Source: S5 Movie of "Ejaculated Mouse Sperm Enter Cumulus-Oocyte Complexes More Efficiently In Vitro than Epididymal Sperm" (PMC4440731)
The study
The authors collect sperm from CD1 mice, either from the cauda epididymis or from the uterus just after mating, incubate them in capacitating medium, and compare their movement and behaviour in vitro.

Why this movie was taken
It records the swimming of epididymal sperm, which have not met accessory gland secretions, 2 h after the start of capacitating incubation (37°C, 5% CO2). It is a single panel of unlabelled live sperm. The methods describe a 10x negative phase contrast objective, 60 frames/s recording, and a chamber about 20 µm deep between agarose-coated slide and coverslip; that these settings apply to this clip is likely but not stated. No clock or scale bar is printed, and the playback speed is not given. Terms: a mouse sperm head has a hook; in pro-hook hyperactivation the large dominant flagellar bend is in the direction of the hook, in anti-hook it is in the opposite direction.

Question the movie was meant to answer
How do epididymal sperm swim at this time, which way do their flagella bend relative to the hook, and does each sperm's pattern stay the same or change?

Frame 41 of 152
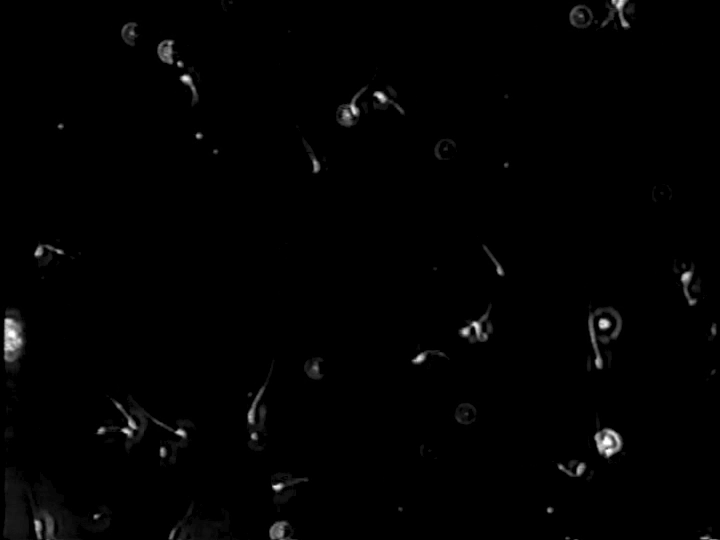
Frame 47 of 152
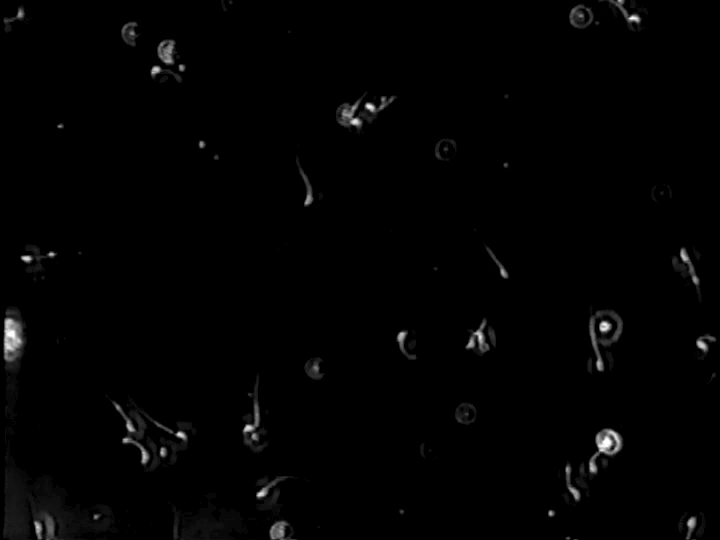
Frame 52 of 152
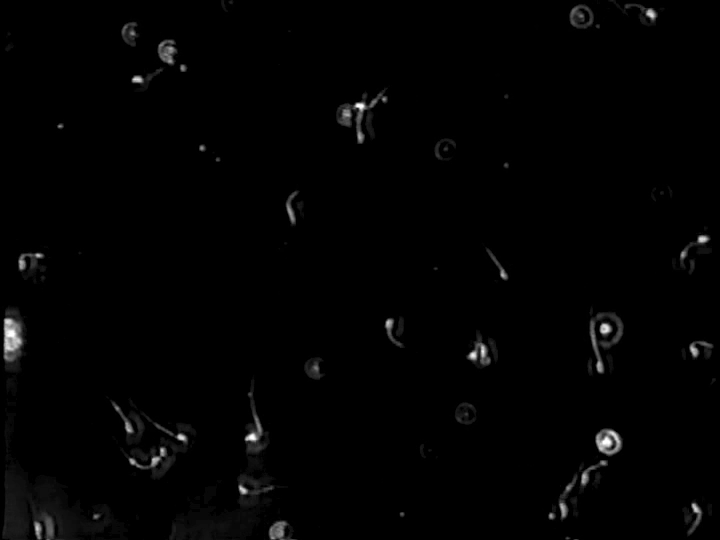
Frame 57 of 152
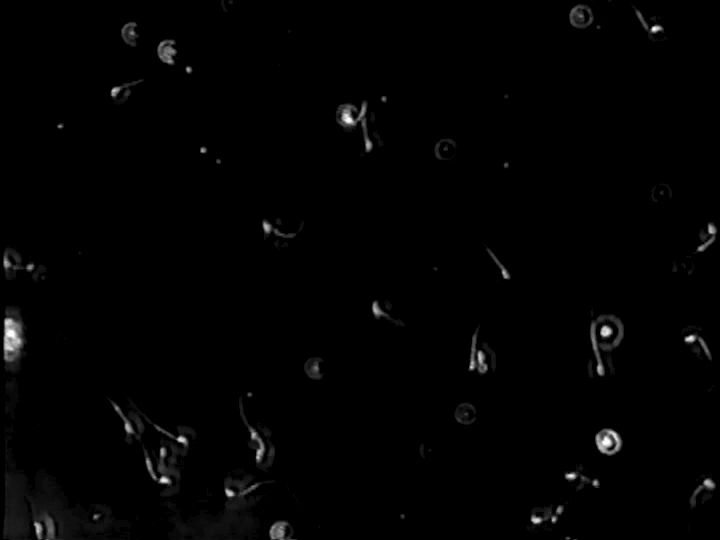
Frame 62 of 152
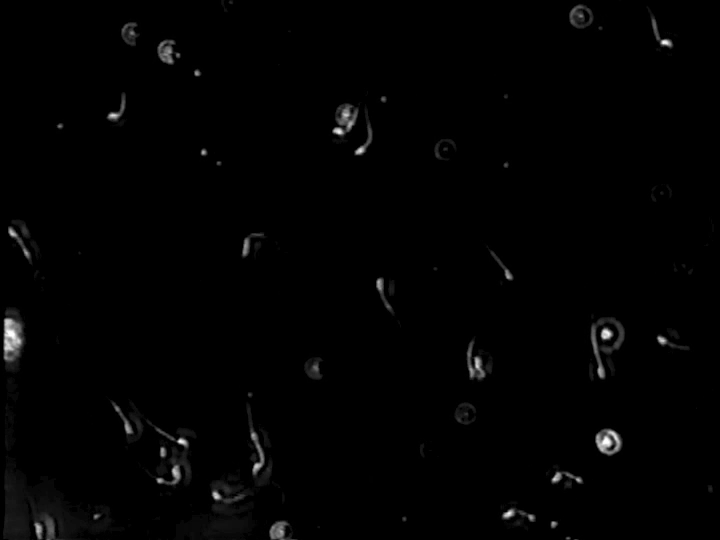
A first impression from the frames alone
One sperm appears to change from a tight curved track to a long straight one. Seen: linking positions across sheets, a sperm swims down (41-52), toward the left (57-69), turns up (70-78), then right (82), making roughly three quarters of a circle. It then holds an almost straight course until 152. The notes describe this path in pieces (the three-frame head swing, the veering sperm left of midfield, and later the steady lower neighbour with smaller arcs) but never join them. Inference: if it is one cell, it lost a turning bias and reduced its head swing, so its pattern changed at the level of the whole track. This bears on whether each sperm's pattern stays the same. Falling flagellar Ca2+, a return to symmetric switching, regular rolling that averages out asymmetry, or a change in distance from the wall could each explain it. The identity through 69-82 is the weak point.

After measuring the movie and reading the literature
One sperm curls round, then abruptly swims straight
One mouse sperm followed through every frame turned steadily clockwise through more than a full circle, then within a few frames stopped turning and swam straight to the end of the clip; such changes are already known in mouse sperm and are often explained by the cell starting to roll, but rolling could not be seen here.

The movie shows mouse epididymal sperm two hours into capacitation. The cause of the path change cannot be tested here: neither head face nor hook side is resolved, and my substitute sign of rolling agreed in only 2 of 4 within-cell comparisons.

The observation itself is sound for the one cell named. Frame-by-frame viewing keeps it separate from its neighbours at frames 69-84 and through a near pass at 97-113. It is linked in all 147 unique frames. The change is larger than reported: the cell turns clockwise from frame 1, tightens from 2.65 to 8.2 degrees per frame, totals about 400 degrees, and stops turning within a few frames near 84-88.

The reader's account needs one correction. Loss of turning and loss of head swing are not one event. Swing falls partly at the straightening (9.4 to 6.9 px RMS) and about as much again afterwards (to 3.4), while the cell slows. The visible front of the flagellum keeps its bend amplitude and period, and its mean bend does not change measurably, but that mean was near zero even in the turn, so the measure is weak.

At the straightening a slow swing of 6-10 frames per cycle appears: share 0.83 in frames 84-118, the only one of four stretches outside its shuffled range. Across 30 non-overlapping windows from 13 cells, more turning goes with less slow swing (Spearman -0.58; -0.53 without this cell). Yet two automatic, unchecked tracks reverse it, and some turning windows in S5 and S4 have plenty of it. S4, the one other movie measured, has a persistent circler and a straight swimmer but no clean switch.

The passages retrieved from the paper report switching between pro-hook and anti-hook bending, not path changes. Fig 1 is a timeline and Fig 3 population means. Babcock and colleagues had already shown in mouse sperm that non-rolling cells circle, rolling cells swim straight on average, and rare rolls abruptly redirect one cell. Bull sperm alternate circling and wandering as rolling stops and resumes.

Onset of rolling is the best single reading, at about 45%; hook-side alternation, a beat change, or a change in distance from the glass remain open. This is a well-documented single example of a known kind of behaviour. The one detail I did not find in print, tightening before release, rests on one cell.

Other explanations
1. Alternation between pro-hook and anti-hook bending replaces one sustained mode, about 22%. For: the paper states that most epididymal sperm switch repeatedly. Against: hook side is unreadable and no shift of mean bend is detectable. It would look much like rolling here. Test needed: higher magnification with hook visible. 
2. Fall in flagellar Ca2+ or return to a symmetric beat, about 15%. For: swing and speed fall, partly at and mostly after the straightening. Against: front bend SD (about 35-42 deg) and period do not change, and mean bend was already near zero in the turn, so this measure may be too weak to detect the asymmetry; the distal tail is not seen. Test needed: Ca2+ indicator. 
3. Change in distance from the glass or tilt, about 15%. For: later slowing and shorter traced length (39 to about 32-33 px). Against: no obvious focus change. It may also be what permits rolling. Test needed: depth-resolved imaging. 
4. Identity swap or tracking artefact, about 3%: frame-by-frame views show one continuous cell; repeated frames removed and no jump found.

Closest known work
Nearest, opened: PMC4354980 (Babcock 2014; passages read). Same: mouse sperm, hyperactivated cells included, 20 um chambers; non-rolling cells circle (>50 cells without exception), rolling cells swim straight on average, rare spontaneous rolls abruptly change the path of one cell. Differs: their published single-cell switch (Fig 4F) is clockwise to counter-clockwise and back, not a tightening spiral into a sustained straight run; they resolve cheek orientation. Left as new: only the tightening before the straight run, in one cell. 
Opened: PMC13187331 (2026; passages read): bull sperm switch between circling and wandering as rolling stops and resumes. Same: circle-to-wander within one hyperactivated cell. Differs: species, viscoelastic fluid with caffeine, minute-scale phases. 
Abstracts only: PMC8387022 and PMC11809349, rolling makes an asymmetric beat progressive; PMC6736438, behavioural switching in human sperm.

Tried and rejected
Identity swap: rejected. First bend tracing dropped too many short cells and was redone. Head brightness as a roll signal: inconsistent. First S4 tracking failed because the stage moved; repeated after registration. The earlier S5-wide correlation (-0.34, 97 overlapping windows, duplicated tracks) was replaced by de-duplicated, non-overlapping windows. The slow swing as a general within-cell marker of straight swimming: not supported, 2 of 4. Joint loss of turning and swing as one event: not supported. S3's printed clock gives about 30 frames/s; applying it to S5 is inference.

